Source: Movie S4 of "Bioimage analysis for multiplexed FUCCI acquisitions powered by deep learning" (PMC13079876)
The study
The authors train deep learning networks to segment and classify nuclei carrying the FUCCI cell cycle sensor in noisy multichannel live imaging. They then track the nuclei and estimate cell cycle position by matching each track's FUCCI intensities to a reference curve (dynamic time warping).

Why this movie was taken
It applies the tracking method to human HaCaT keratinocytes in a scratch assay, spinning disk confocal, 100x. Cyan (mTurquoise2) marks G1, magenta (miRFP670) marks S/G2/M, both together G1/S; the sensor is very dim just before and after mitosis. The cells also carry EGFP alpha-tubulin, which can bleed into cyan, and an RFP actin reporter. Outlines appear to be the nuclear segmentation masks and trailing lines the tracks; their colour codes are not stated. Numbers are estimated cell cycle percentages, not direct measurements; "nan%" presumably means no estimate. Single panel; printed clock 0 to 600 min, 41 frames (about 15 min apart if evenly spaced). The scale bar is unlabelled (10 µm in the related figure; unsure whether this applies here).

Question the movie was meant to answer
What cell cycle percentage does the method assign to each tracked nucleus over time, and how does it compare with the nucleus's FUCCI colour?

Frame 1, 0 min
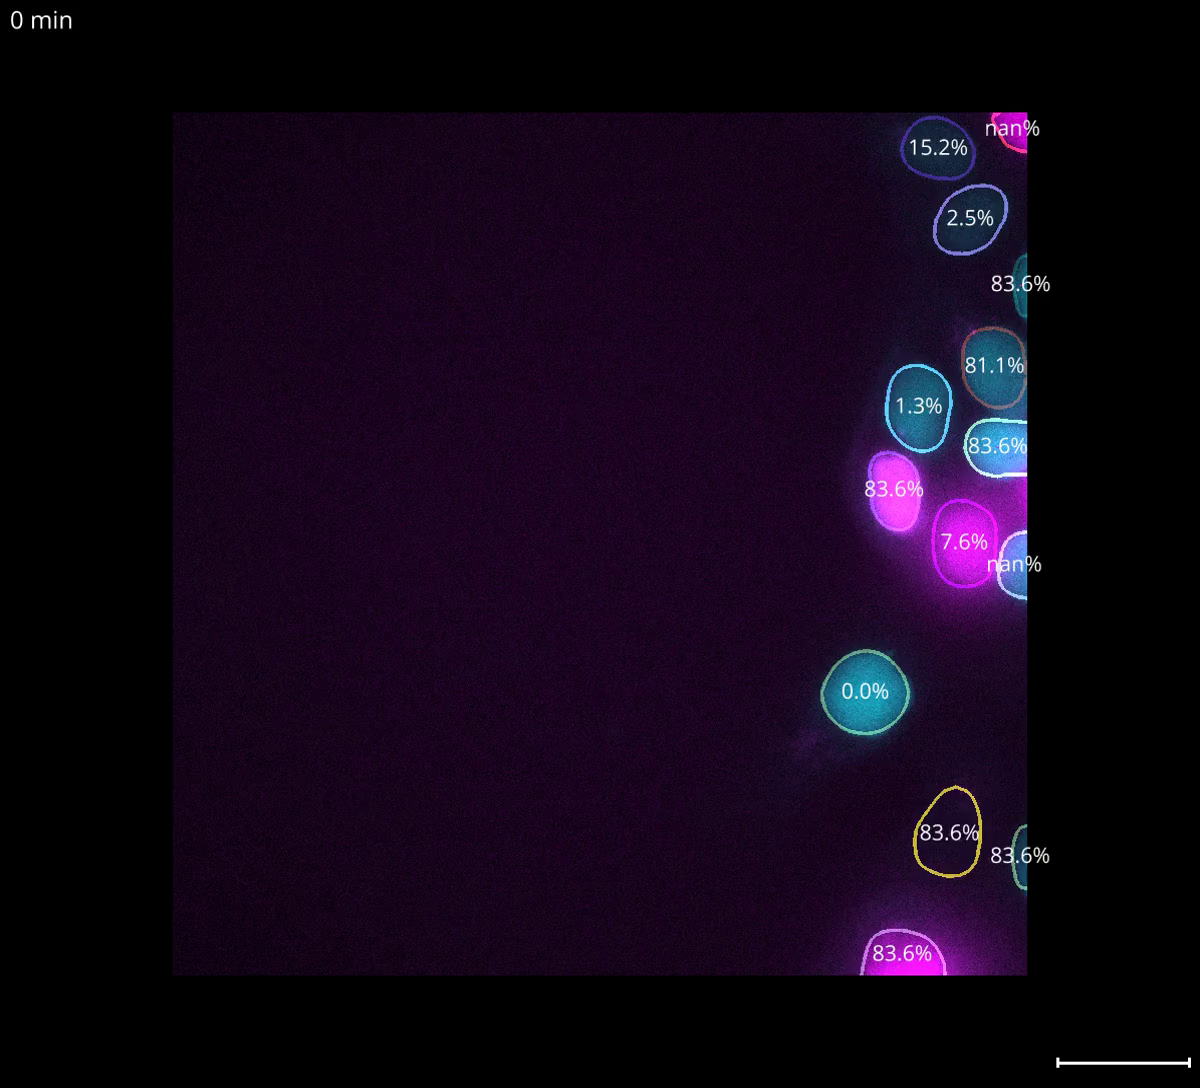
These are human HaCaT keratinocytes, skin epithelial cells that close a scratch by crawling into the gap, with division behind the edge adding cells. Their FUCCI reporters follow timed protein destruction. In typical designs, a Cdt1 fragment survives in G1 and is degraded as S phase begins, while a geminin fragment builds up through S/G2/M until APC/C destroys it around mitotic exit (PMC10958192). mTurquoise2 therefore reports G1, miRFP670 reports S/G2/M, and overlap reports G1/S. The movie tests whether each nucleus's reporter history can place it in the cycle while the cells move.

At the start the gap is open: all the nuclei lie along one margin of the monolayer. The population is asynchronous. The large round leading nucleus carries mTurquoise2, as expected in G1. The foremost nucleus of the neighbouring cluster is bright in miRFP670 but still holds clear mTurquoise2, suggesting G1/S or early S, while a nucleus just behind it shows almost only miRFP670. Two nuclei cut off by the field edge seem to show both, but they lie in miRFP670 haze. One outlined nucleus is nearly dark, so it may be close to mitosis or express the sensor poorly.

The estimates fit unevenly: 0.0% and 1.3% suit G1, but an mTurquoise2 nucleus reads 81.1% and the almost pure miRFP670 nucleus 7.6%. The value 83.6% recurs across very different reporter states, so it is probably a matching artefact rather than shared biology.

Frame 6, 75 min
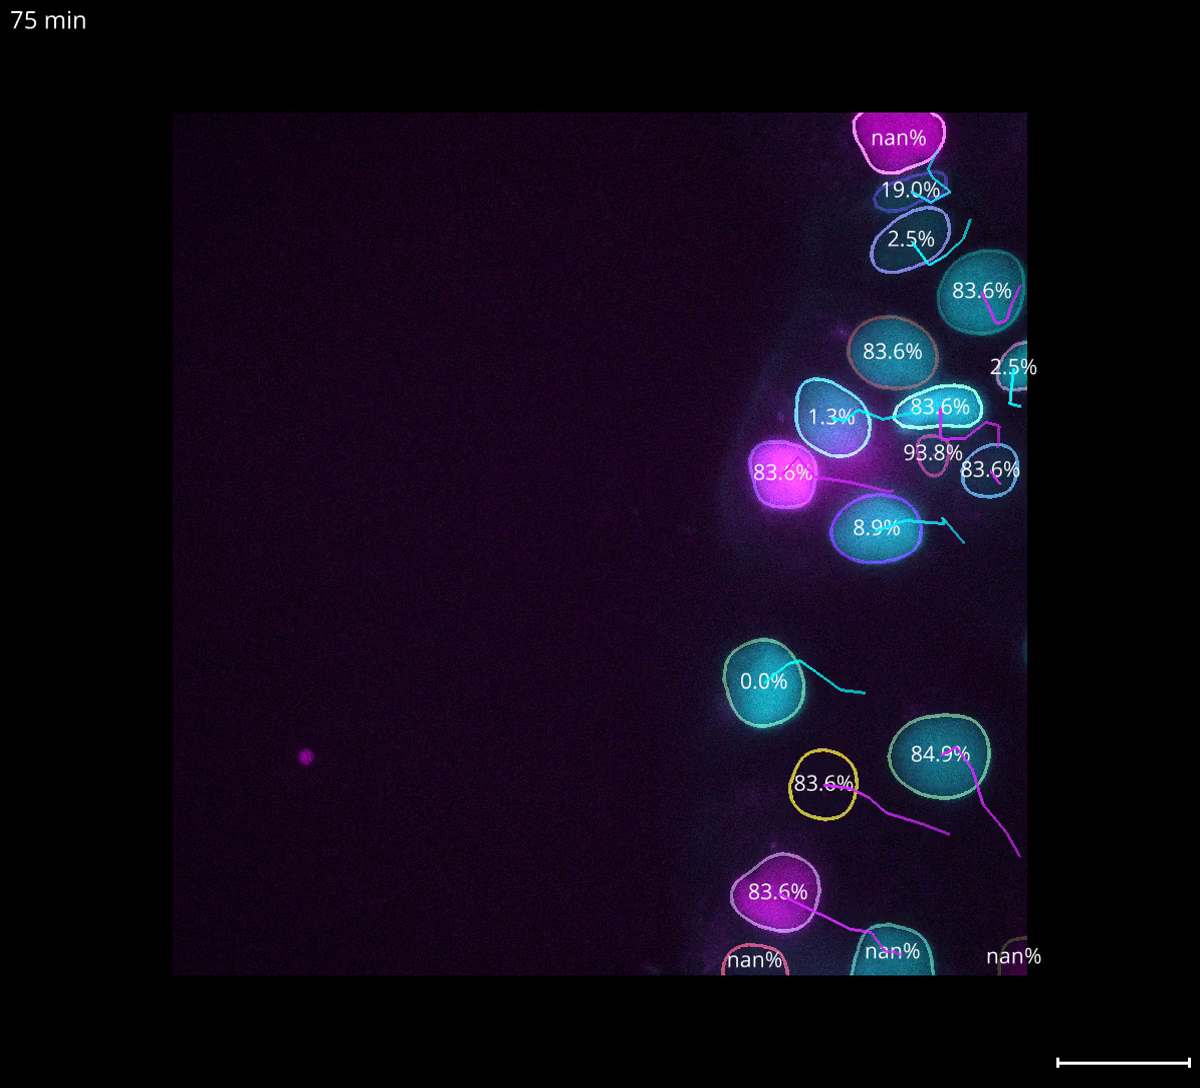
The keratinocyte sheet is advancing into the scratch: its leading nuclei have moved forward by slightly more than one diameter, and faint cytoplasm reaches ahead of them. Neighbours share a direction but take different paths, pointing to collective crawling rather than stage drift alone.

Behind the miRFP670 leader, cells appear to be in mitosis. By 15 min the nuclear miRFP670 of the 7.6% cell has become diffuse, as when the nuclear envelope opens, and a second diffuse patch lies farther back. That rear patch fades between 30 and 60 min, and small dim nuclei are outlined there at 60 and 75 min. APC/C destruction of the geminin-type reporter followed by two newborn nuclei would explain this, although no chromosomes are resolved. The patch beside the leader, continuous with the 7.6% cell, stays diffuse, so that cell may be rounded above focus. The 7.6% label itself hops between 15 and 30 min to the adjacent mTurquoise2 nucleus, now 8.9%, so it does not follow one cell from S/G2/M into G1.

The two edge nuclei, now clear of the haze, carry mainly mTurquoise2. The dark nucleus stays intact for 75 min, favouring poor expression over mitosis. Frozen 83.6% labels still span opposite reporter states.

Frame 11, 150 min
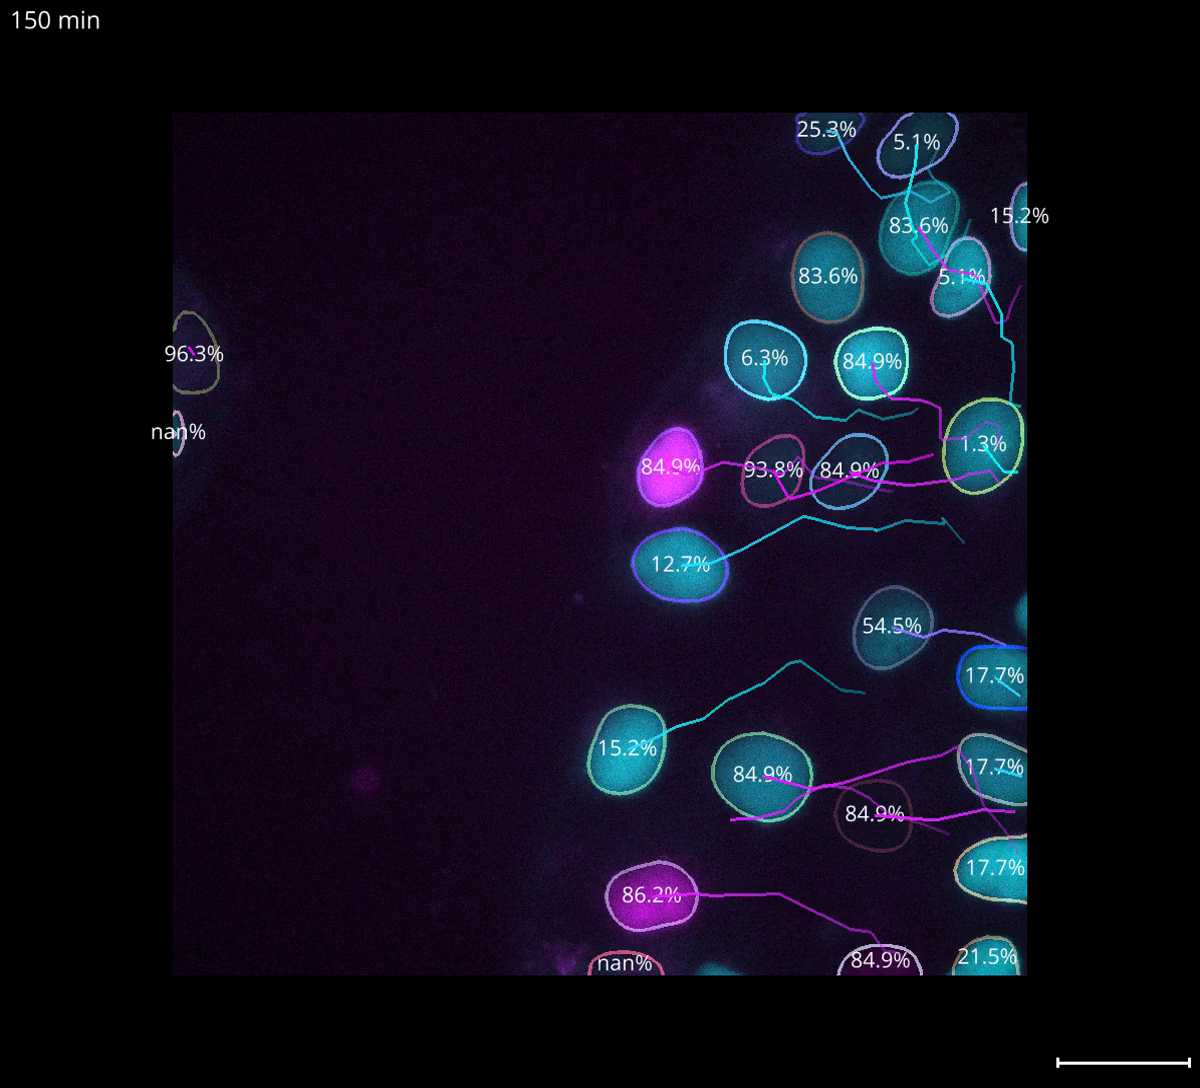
The sheet keeps crawling into the gap: leading nuclei advance by roughly another one and a half diameters, and follower nuclei enter behind them. From 135 min, nuclei of the opposing margin enter from the far side. Stage drift would carry both margins the same way, so this supports two fronts converging.

Most leaders keep mTurquoise2, so they are closing the gap while in G1. Two estimates rise smoothly, 8.9 to 12.7% and 1.3 to 6.3%, about right for 75 min of a roughly day-long cycle. The former 0.0% nucleus reaches 15.2%, jumping from 5.1 to 13.9% in one step without a matching reporter change, probably a matching jump.

Behind the bright miRFP670 leader, two dim nuclei enlarge as the diffuse miRFP670 fades. This strengthens the case for daughters re-expanding after APC/C activation, although no division was resolved. The dark nucleus loses its outline at 150 min; mitosis or failed segmentation could explain it.

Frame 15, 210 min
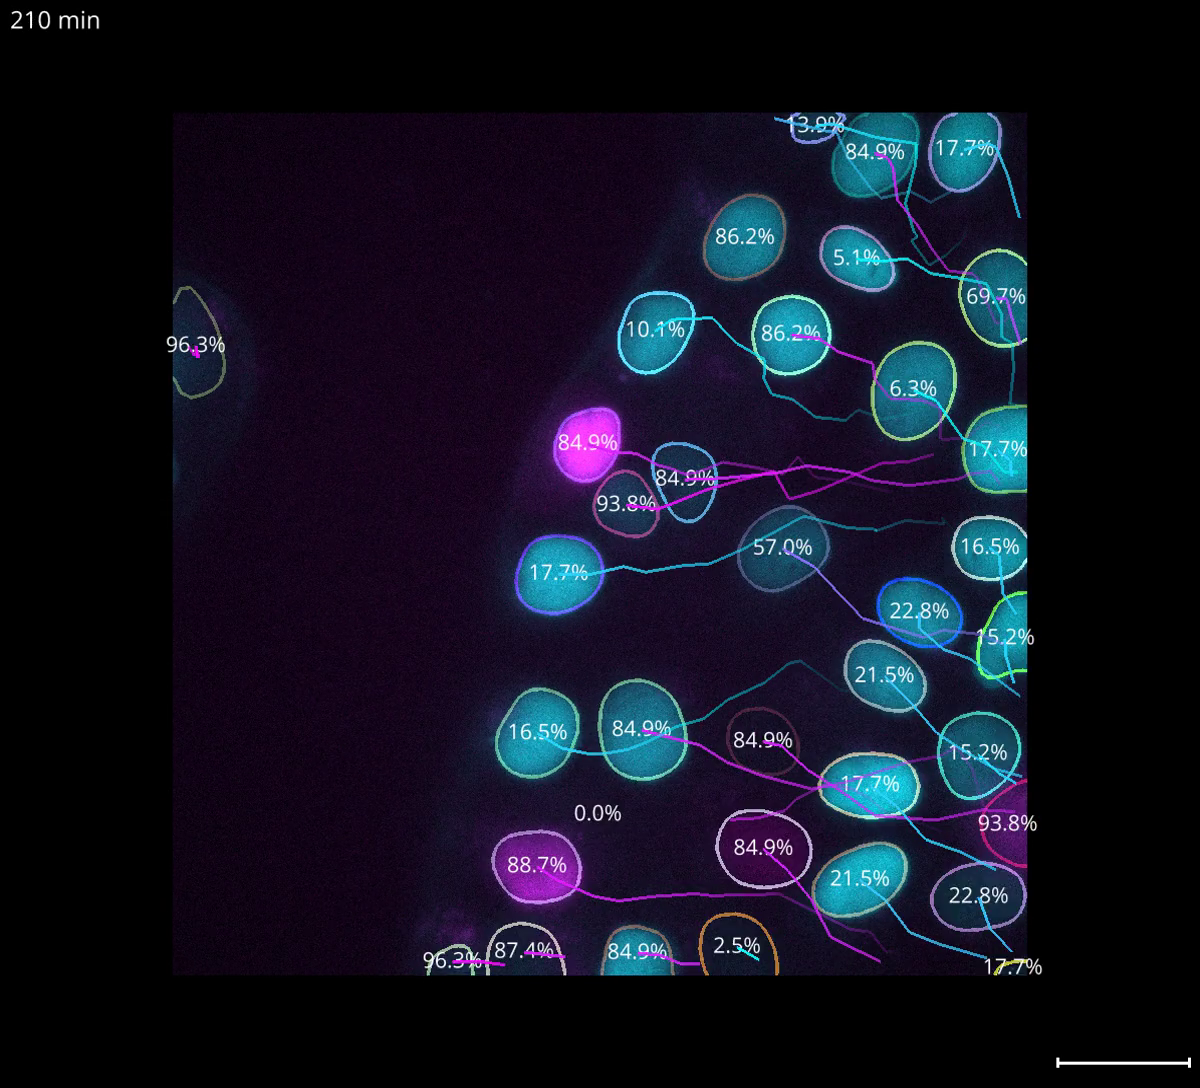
The keratinocyte sheet continues its collective crawl: leading nuclei advance about 1.1 to 1.7 diameters in 60 min and followers keep pace or slightly exceed them. The nucleus on the opposing margin stays almost still, so I overstated convergence of two fronts; for now this margin does nearly all the closing. The contrast also argues against simple stage drift.

Most cells near the front remain in G1 by mTurquoise2, and no mitosis is visible. The two dim nuclei travel almost two diameters, faster than the miRFP670 leader, and close up behind it. Both are free of miRFP670 and their faint mTurquoise2 is creeping upward, as expected of early G1 daughters, but their 93.8% and 84.9% labels disagree with each other and with early G1.

Several G1 estimates climb steadily (12.7 to 17.7%, 1.3 to 6.3%), about 1.3% per frame. That matches a roughly 20 h cycle, but probably also reflects fixed steps along the reference curve. Two brief 0.0% labels mark no visible nucleus, so they are not evidence of births.

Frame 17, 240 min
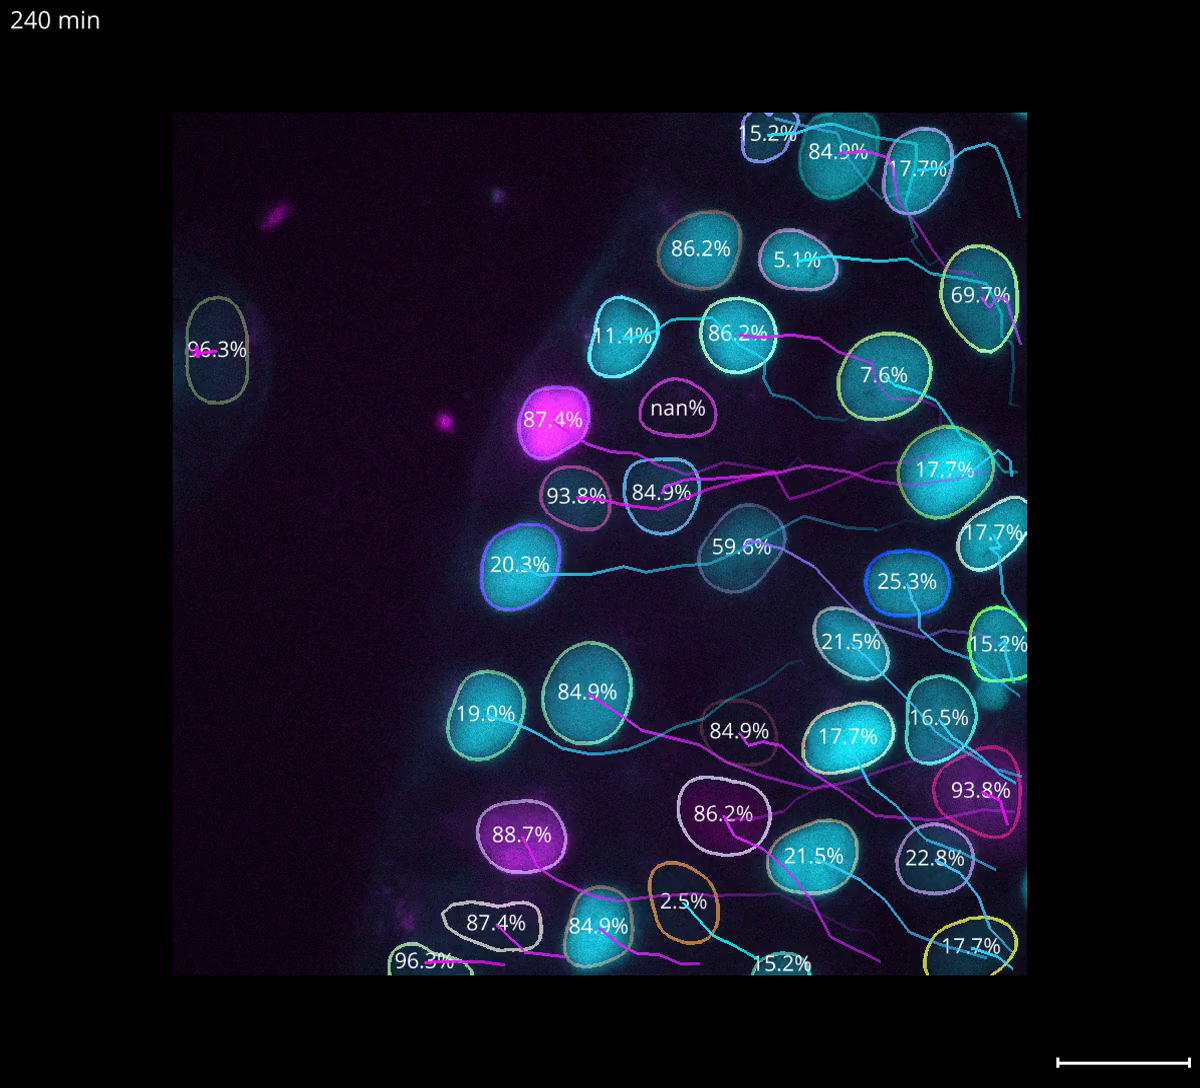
The keratinocyte sheet keeps crawling as a unit: leading nuclei advance by nearly half a diameter in 30 min and followers keep pace. The opposing-margin nucleus, almost still earlier, now shifts toward the gap. One short step is only weak support for a second advancing front.

The miRFP670 leader stays strongly labelled while migrating, so APC/C has not cleared its geminin-type reporter. Its mTurquoise2, clear at 0 min, has meanwhile fallen by about a quarter, as expected if a cell that began near G1/S is moving through S phase and losing its Cdt1-type reporter. Its estimate rises from 84.9 to 87.4%. Behind it, both dim nuclei have gained roughly a third to a half more mTurquoise2 since 135 min, in parallel and without miRFP670. This supports two sisters entering G1, which their 93.8% and 84.9% labels miss.

A nearly dark nucleus is newly outlined nearby from 225 min, with "nan%". Its persistence and slight advance suggest a real, poorly expressing or perimitotic cell, but no division is visible.

Some mTurquoise2 nuclei gain about 2.5%, while equally G1-like neighbours stay fixed at 5.1, 17.7 or 21.5%. Those stalls probably reflect matching rather than arrest.

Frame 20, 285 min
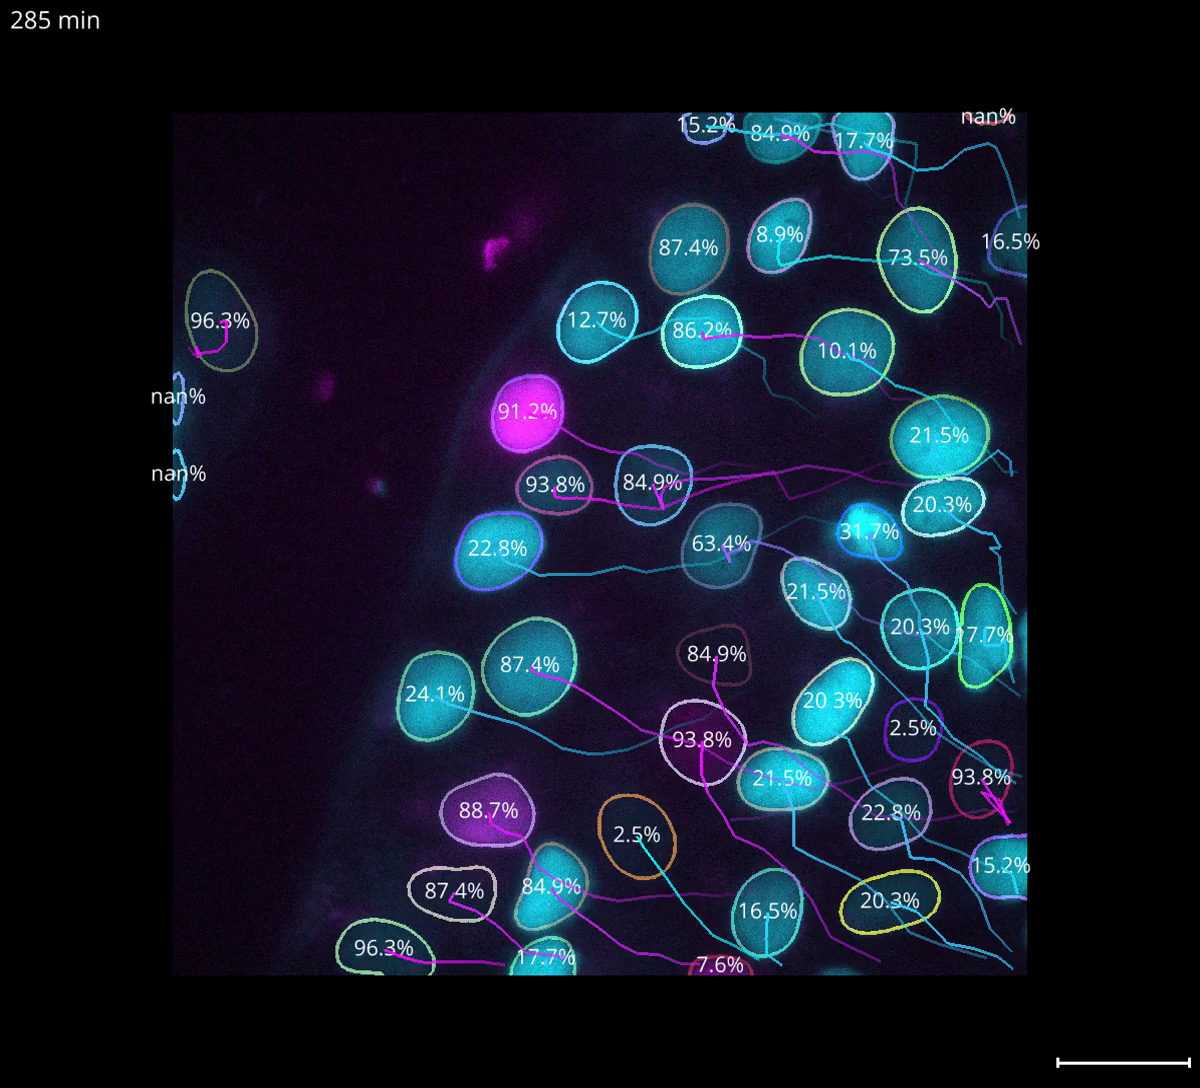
Behind the front, a cell has probably divided. A large nucleus carrying miRFP670 at 240 min is gone by 255 min; a small, dim nucleus is outlined there by 270 min and a second beside it by 285 min, each a little over half the area of the first and neither with miRFP670. APC/C clearing the geminin-type reporter at mitotic exit and sharing of one nucleus between two daughters explain this best, though no condensed chromosomes are resolved. The two small nuclei read 93.8 and 2.5%, so the method has carried the mother's track into one likely sister.

Farther up the sheet, one mTurquoise2 nucleus becomes smaller, brighter and irregular from 270 min. Without prior miRFP670, mitosis fits poorly; condensation during death or extrusion is possible, as is EGFP-tubulin bleed-through from a rounding cell. Its estimate, climbing from 25.3 to 31.7%, misses the change.

Leading cells advance about a third to two-thirds of a nuclear diameter. The miRFP670 leader shows no APC/C clearance, while its mTurquoise2 keeps falling. The opposing-margin nucleus moves mainly along its edge, weakening my convergence suggestion. The 5.1% and 17.7% stalls resume, supporting matching pauses over arrest.

